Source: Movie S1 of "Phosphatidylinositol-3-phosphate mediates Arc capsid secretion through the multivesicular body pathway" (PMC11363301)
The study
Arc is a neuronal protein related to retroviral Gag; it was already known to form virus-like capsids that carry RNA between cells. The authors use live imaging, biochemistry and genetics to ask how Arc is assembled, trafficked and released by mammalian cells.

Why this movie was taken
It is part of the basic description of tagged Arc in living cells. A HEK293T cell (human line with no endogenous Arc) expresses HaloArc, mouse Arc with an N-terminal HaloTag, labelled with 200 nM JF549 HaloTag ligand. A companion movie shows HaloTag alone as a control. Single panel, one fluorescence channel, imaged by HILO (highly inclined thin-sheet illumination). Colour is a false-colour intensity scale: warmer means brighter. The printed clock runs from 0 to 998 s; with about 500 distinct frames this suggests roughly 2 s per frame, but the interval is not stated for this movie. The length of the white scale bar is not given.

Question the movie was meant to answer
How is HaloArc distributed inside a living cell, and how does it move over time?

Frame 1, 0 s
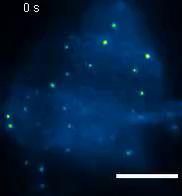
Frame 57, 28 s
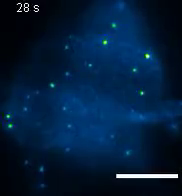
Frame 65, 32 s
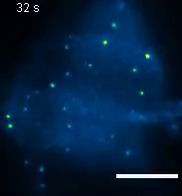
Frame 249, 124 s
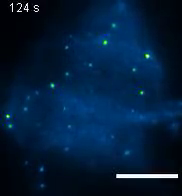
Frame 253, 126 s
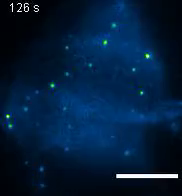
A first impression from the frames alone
The slow creep on the process side looks like an ordered contraction, not unrelated slips. Seen by eye from the contact sheets: the two uppermost of these puncta creep toward the lower body. The next one down moves mainly inward. The one below it shifts slightly toward the upper body late on. The process-base punctum moves further that way, and the process punctum furthest. The sign and size of the shift therefore change in order along the cell, as if this side were shortening toward its upper-middle part. The notes used differing directions to favour separate slippage, but graded deformation of one cortex or cytoskeletal mesh would also produce them. The clusters would then act as markers of a slowly contracting scaffold. Against this, timing is not uniform: the second punctum moves mostly around 200-500 s, the brightest one mainly after about 400 s, and the third from the top of this set mostly near 950 s. The other side of the cell does not clearly fit the same pattern.

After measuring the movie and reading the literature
Nearby Arc clusters creep together, without ordered contraction
In one cell, six slowly creeping Arc clusters shift in order along one side, but clusters next to them break the order; what holds up is only that close neighbours tend to move the same way.

Not available here: a cytoskeletal marker, a drug, raw data, or a second usable cell (0 of 5 other movies could test it). Cause is therefore untested, and everything below is one cell.

The first reader saw six Arc clusters on the process side shift in order along the cell and read a contracting scaffold. The order is there: 6 of 6 vertical shifts fall in sequence, from +1.76 and +1.65 px at the top through -0.20 and -0.64 to -2.51 and about -4.2 px at the process, against scatter of 0.05-0.35 px. At about 0.166 um per pixel this is 0.3-1 um. One timing was misassigned: the late step near 950 s is the fourth cluster's, not the third's.

Two halves of the interpretation fare differently. That the clusters are 'not unrelated slips' is supported at short range. 10 of 12 pairs closer than 20 px point the same way, more than shuffled positions or randomly directed slips give (p 0.001 each). It also holds for the 17 clusters outside the chosen six by a neighbour-average test (p 0.024-0.036). It is weak: the neighbour field explains at most 13% of the movement, nothing useful without the process punctum, and removing a small common motion leaves p 0.01-0.05.

'Ordered contraction' is not supported. In its favour, the six alone fit a line well (held-out Q2 0.88) and a uniform strain field better than random slips (p 0.009), and the seven including the top cluster still rank in order (p 0.003). But the six were picked after looking. The cluster above and the two below break the sequence; with nine, Q2 is -0.04, the rank trend p 0.05-0.12 and the strain field fails (p 0.38). Shuffled data contain some ordered six in 10-18% of trials. Movements are not simultaneous, middle spacings hardly change, and shortening is confined to the process base. The margin moves in near the process but out near the top.

Global drift is too small to explain it (median shift 0.2 px). The likeliest account is vesicles carried in local patches of cytoplasm, plus inward movement in the process; this is inference. Caveolin-1 vesicles moving with actomyosin flow are a known precedent (PMC8076160). The source paper calls these puncta almost static and plots diffusion and step sizes (Figs 2, 4), while Fig 5 shows no motion. Its Methods duration conflicts with the movie clock, so speeds should not be quoted. Many cells with an actin marker and myosin inhibition would decide.

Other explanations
(1) One ordered contraction of this side: about 15%. For: 6 of 6 in order; held-out line Q2 0.88, or 0.89 without PR; affine field beats independent slips for the six (error 0.69, p 0.009); neighbour field for the six p 0.037, 0.019; seven including T1 keep rho -0.89 (p 0.003) though Q2 falls to 0.55; dy in the two halves correlates 0.71; order in 200 s windows rho -0.43 to -0.94. Against: T1 above (+0.44) and B3, B2 below (+0.40, +0.24) break the order; with all nine, rho -0.55 (p 0.12; 0.051 against random directions), Q2 -0.04, affine error 1.44 (p 0.38). Shuffles of nine or ten contain an ordered six in 10-18% (19-34% if either component counts). Half-times 300-700 s; velocity correlations -0.67 to +0.62; M1-M2 and M2-M3 spacing -1.1% and +0.2%, shortening only at M3-PB (-7.7%) and PB-PR (-15.3%). B3 and B2 may belong to another lobe, which would weaken this. Margin at half-maximum moves in 4-5 px at y=86-98, within 2 px at y=60-80, and OUT 4-5 px at y=40-50. (2) Independent slips: about 8%. For: unsynchronised timing, two discordant pairs. Against: tests above. (3) Stage drift, rotation or focus magnification as main cause: about 7%. (4) Compression or focus shifts of dim puncta: about 5%; may affect PB and early PR, not bright T2 and M1.

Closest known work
Nearest: PMC8076160 (opened in passages): in U2OS cells cytoplasmic caveolin-1 vesicles move with retrograde flow of actomyosin arcs. Same: vesicle puncta moving together with a scaffold. Different: protein, cell, and actin is labelled there; left as new here is only that Arc clusters in one HEK cell show neighbour-shared creep, carrier unknown. PMC11363301 (source, opened): same puncta called almost static; diffusion only. PMC6125338 (opened): myosin-II raises effective diffusivity of fibroblast vesicles; fast fluctuations, not shared creep. PMC11203824 (opened): EGFP-Arc diffusion set by slow partners or vesicles; no tracks. PMC5426369 (abstract only): Arc with F-actin binder drebrin A.

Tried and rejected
One affine field: for nine right-side puncta and for the cell, held-out error exceeds zero motion, though for the six alone it does better. Inward contraction of the whole cell: mean 0.40 px, p 0.08; 0.20 px, p 0.24 without PR. SVD of the six (96% in one mode; 93% without PR) not used, since slow one-way tracks always give a dominant mode. Fixed-threshold margin retraction is confounded by fading (blue 93.7 to 78.5). Fig 2A as an extra time point: hand-read, residual at least 1.25 px, too coarse. Automatic matching in other movies too noisy. Many groupings were tested without multiple-test correction, so single p values near 0.02-0.05 are weak. My first draft wrongly confirmed the 950 s timing for the third punctum, left out the six-only fits in favour of contraction, and put independent slips too high.

